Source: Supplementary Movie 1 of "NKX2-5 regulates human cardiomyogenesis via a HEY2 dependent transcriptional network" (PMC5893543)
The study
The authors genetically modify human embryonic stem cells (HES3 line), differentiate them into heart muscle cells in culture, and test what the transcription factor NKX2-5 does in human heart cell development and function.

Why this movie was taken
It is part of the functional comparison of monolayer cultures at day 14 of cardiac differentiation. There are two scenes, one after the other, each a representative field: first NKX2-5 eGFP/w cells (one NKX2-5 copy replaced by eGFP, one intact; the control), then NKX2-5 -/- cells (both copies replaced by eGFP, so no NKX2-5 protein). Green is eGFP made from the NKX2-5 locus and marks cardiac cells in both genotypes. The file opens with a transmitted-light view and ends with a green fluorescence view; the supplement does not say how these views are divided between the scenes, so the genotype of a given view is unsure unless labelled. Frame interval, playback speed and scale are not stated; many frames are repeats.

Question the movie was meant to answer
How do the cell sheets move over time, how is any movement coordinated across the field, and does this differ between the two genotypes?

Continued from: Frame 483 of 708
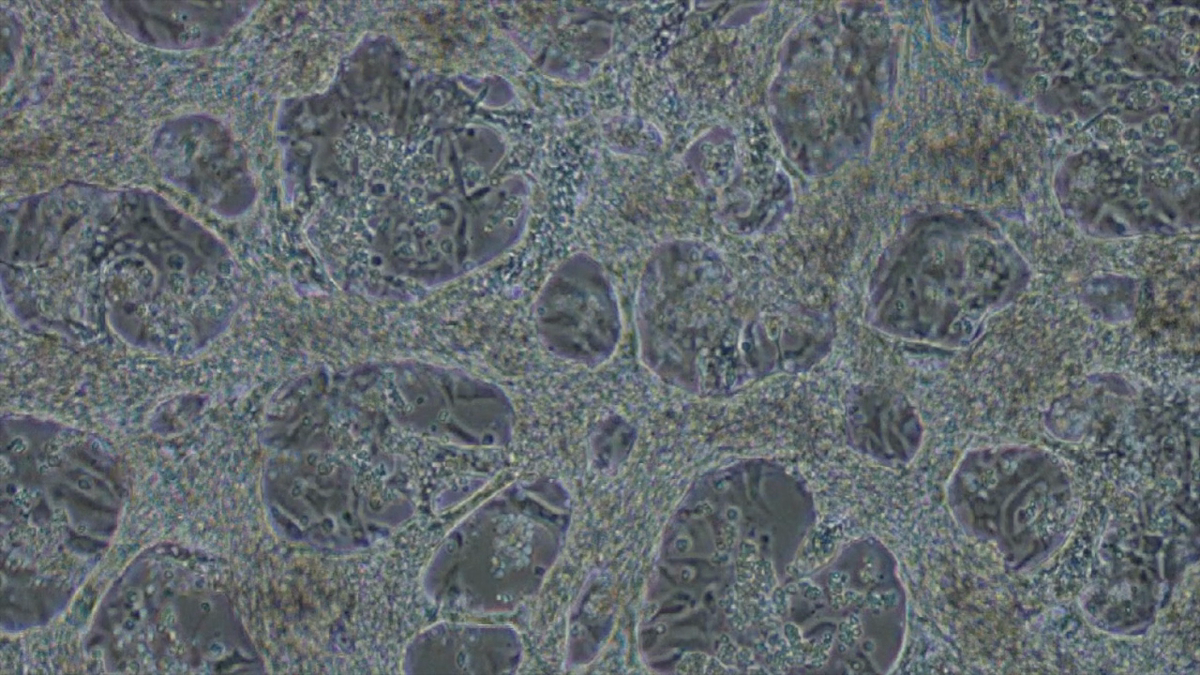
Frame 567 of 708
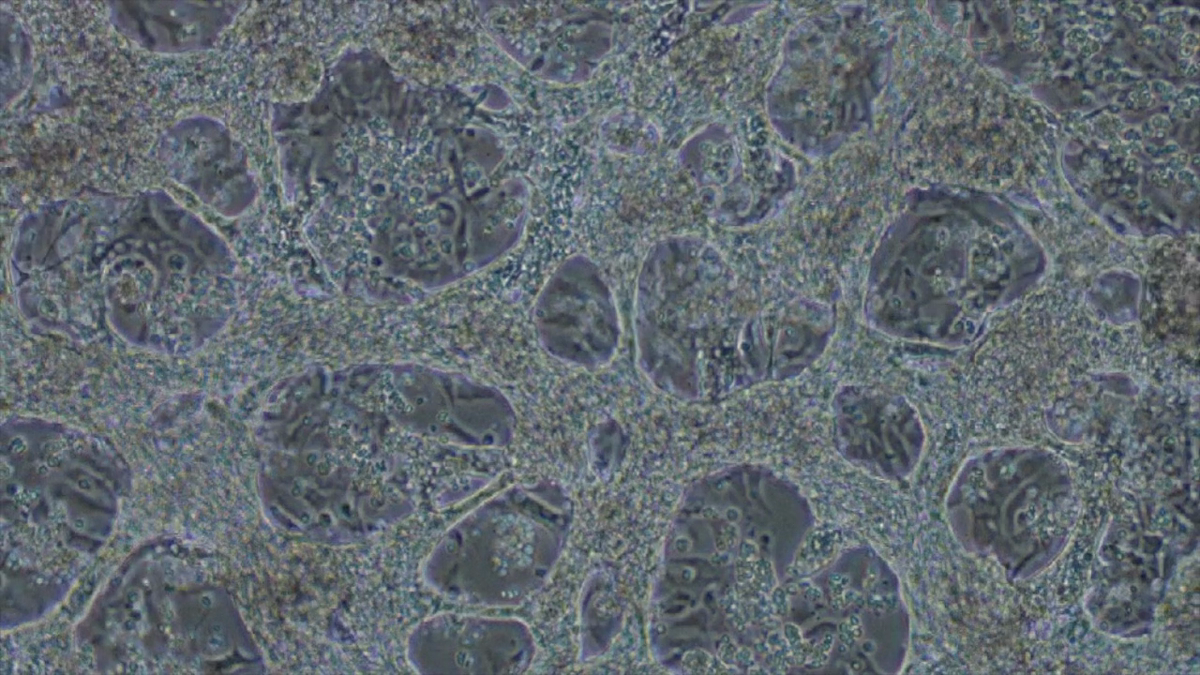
Regions of the NKX2-5 null sheet are drifting relative to one another, so they do not follow one fixed wave. Each region finishes the beat seen at frame 483, completes another and is now in a further contraction, with the tissue recoiling fully between beats, presumably by clearing calcium.

The order changes as they do so. In the first beat the upper right ends its stroke about five frames after the centre; in the next two they coincide or the upper right is slightly ahead. The far-left tissue also closes its gap, from about ten frames late to two. In the current frame the far left, lower left and upper right are all displaced together. Even so, about a third of the tissue is not shortened at the closest alignment.

Conduction along a fixed path would keep the lag constant, as it did in the control. A lag that shrinks to nothing is the mark of rhythms of slightly different rate, here faster in the upper right than near the centre. Independent or weakly coupled pacemakers are therefore the simpler reading; a pacemaker site that shifts between beats is the main alternative. Mechanical pulling between strands may still blur the boundaries.

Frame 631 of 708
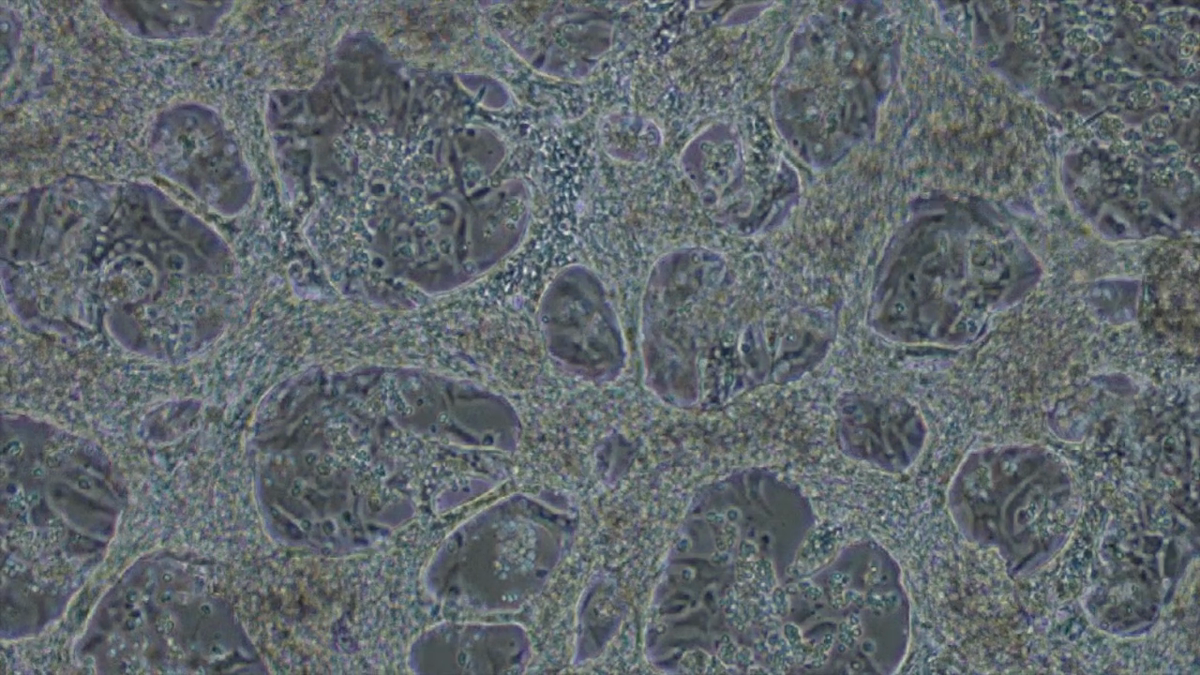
The NKX2-5 null sheet recovers from the contraction caught in the previous frame, completes another beat, recoils, and enters a new one, but the upper right now leads it. In the full beat the upper-right tissue ends its stroke about five frames before the centre and lower left, and the upper far left is last. After each contraction the central-left gap widens again, so the cells are still relaxing well enough between beats to repeat the stroke.

The present frame catches the next onset in the same order: the upper right is streaked by motion and well into its stroke, the wall of the central-left gap has started inward, and the far-left tissue still lies outward as at rest.

The upper right trailed the centre when this scene began and now runs ahead of it, so their order has reversed within six beats. No single conduction path does this. The tissue probably contains regions paced at slightly different rates and only weakly coupled, even though it is physically continuous. The regions are closer in step here than at the start, which may be no more than two rhythms passing through alignment.

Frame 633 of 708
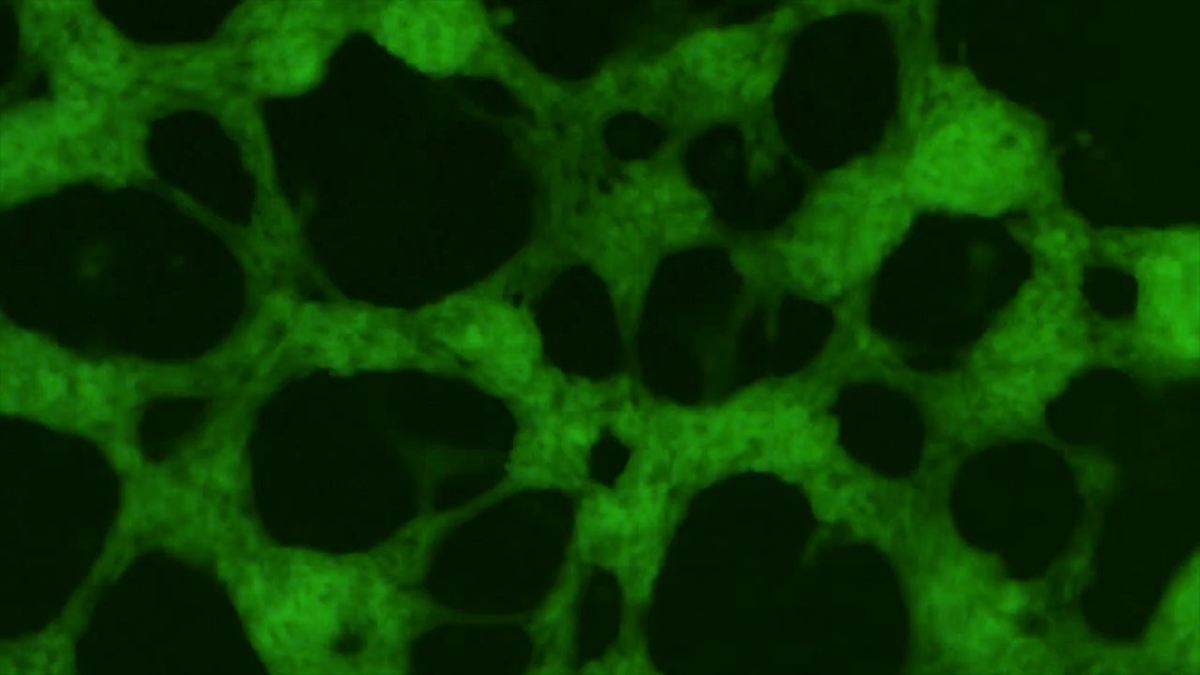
The NKX2-5 locus is switched on almost throughout the beating null sheet. The same field is now seen in fluorescence, and eGFP fills the tissue around the gaps and several thin bridges. The cells have therefore entered the cardiac programme far enough to activate this locus without making its protein, so upstream cardiac regulators can probably drive it without NKX2-5 feeding back on its own gene. The labelled network also gives depolarisation a nearly continuous cardiac route across the field.

Most flattened and rounded cells in the gaps, including the crowd at the upper right, show little or no eGFP, supporting a non-cardiac or dying identity; a few faint strands may be thin cardiac extensions. Brighter patches at the right match dense transmitted-light tissue and are probably multilayered, but the coarse, rounded-cell tissue beside the large upper-left gap is dimmer, so density there need not mean more cardiac cells.

eGFP brightness cannot be compared between genotypes because null cells carry two reporter copies. The view switch also prevents judging contraction here.

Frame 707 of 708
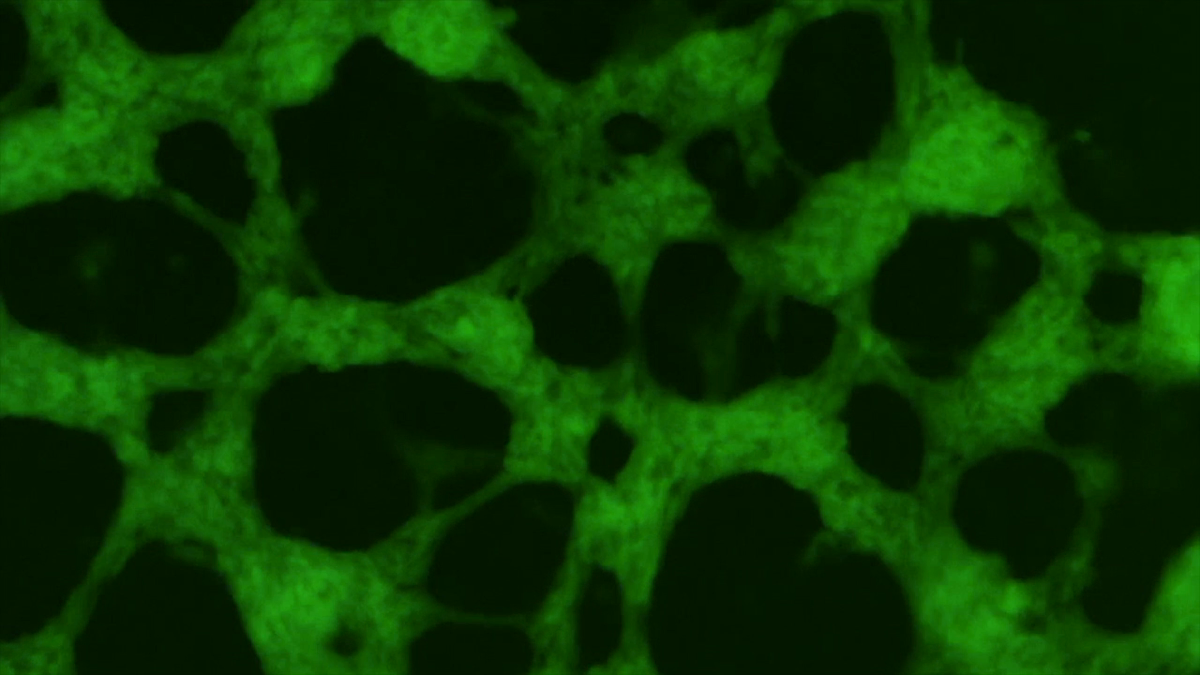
The null sheet keeps beating through this fluorescence view, and its two sides are now almost in opposite phase. The lower-left tissue completes two contractions and ends in a third. Each time it has recoiled fully, the upper-right tissue is at the end of its own stroke; when the lower left is pulled in again, the upper right is back at rest. The final frame shows the lower left drawn inward with the upper right relaxed. This differs from the near-alignment late in the transmitted-light view, as expected if the regions keep separate rhythms, although the two views are separate recordings. At the lower left, each contraction lifts the sheet margin off a dim eGFP-positive patch, probably a thin cell layer anchored to the substrate. Because both out-of-phase regions and the strands between them are eGFP-positive, non-cardiac gaps alone do not explain the mismatch.

Across both scenes, NKX2-5 loss abolishes neither beating nor recovery in any large region, but coordination is lost: the control beats as one with a fixed right-to-left lag, while null regions drift through changing lags. Whether weak coupling, extra pacemakers or the narrow strands cause this needs voltage or calcium imaging; force is not measured.

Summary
By day 14, both genotypes have built cohesive cardiac sheets that repeatedly shorten and recoil. In such tissue, action potentials release calcium and activate sarcomeres; gap junctions pass on depolarisation, while adhesive junctions carry force. This movie shows the resulting movement, not voltage or calcium.

In the first field (frames 37-351), titled as the NKX2-5 eGFP/w control, gap edges move while isolated cells inside the gaps stay still, so the sheet itself is contracting. All of it beats every 22 frames or so, with the right leading, the centre next and the left last (121, 205, 349). From frame 257, eGFP shows NKX2-5 locus activity almost throughout the sheet.

After the title at frame 353, the null sheet (from frame 399) also beats, but its regions contract at different times and drift relative to one another (483-707). From frame 633, eGFP marks most of this tissue, so the locus is active without NKX2-5 protein. Both sheets recover between beats, implying repeated calcium clearance. Frame interval is unknown, so events can be placed only by frame number.

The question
Yes, coordination differs between these two fields. In the control, nearly all the tissue shortens together and then nearly all recoils (from under 5% to over 95% shortened), every region has the same period, and the right-to-left lag of about a third of a cycle is the same in every beat. One rhythm propagating through coupled cells is the likeliest explanation, though mechanical pulling could contribute.

In the null, the shortened share stays between about a third and two thirds, so the field is never all contracted or all relaxed. Most regional cycles last about 35-42 frames. The upper right first trails the centre by a third of a cycle (by frame 425), aligns with it (about 528) and then leads (602), and in fluorescence it is nearly opposite to the lower left (657, 707). A fixed conduction path cannot give changing lags; weakly coupled local pacemakers can. Local area change is of similar size in both fields, about a tenth. If both scenes play at the same speed, null beats are about 1.7 times slower. Force and conduction speed are not measured, and one field per genotype cannot prove cause.

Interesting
1. What uncouples the null regions? Fewer gap junctions, added pacemaker-like cells or long thin strands are all possible. Another NKX2-5 knockout human line kept strong connexin 40 and 43 but suppressed connexin 45 (PMC10487652), so a general loss of gap junctions should not be assumed. Confidence is high that the regions are out of step here, low for the mechanism. Voltage or calcium mapping with contraction blocked, and dye transfer between cells, would separate these.

2. The null tissue forms a network of strands around many gaps (399, 633), whereas the control field is more continuous (37, 257). Geometry alone might weaken coupling, and seeding could explain the geometry. Confidence in a genotype effect is low. Test null and control cells patterned into the same strands, with NKX2-5 restored. In Supplementary Movie 3, null cells with induced NKX2-5 moved about four times farther than untreated ones, but the untreated field beat weakly at nearly one period, so asynchrony may vary between null fields.

3. Many cells in the gaps show little or no eGFP, and those that could be followed stayed nearly still during beats (257, 633). They may be non-cardiac cells or, if rounded, dying cells. Confidence is moderate that most are not NKX2-5-expressing cardiomyocytes, low for identity. Stain for cardiac troponin T, stromal and endothelial markers, and cell death.

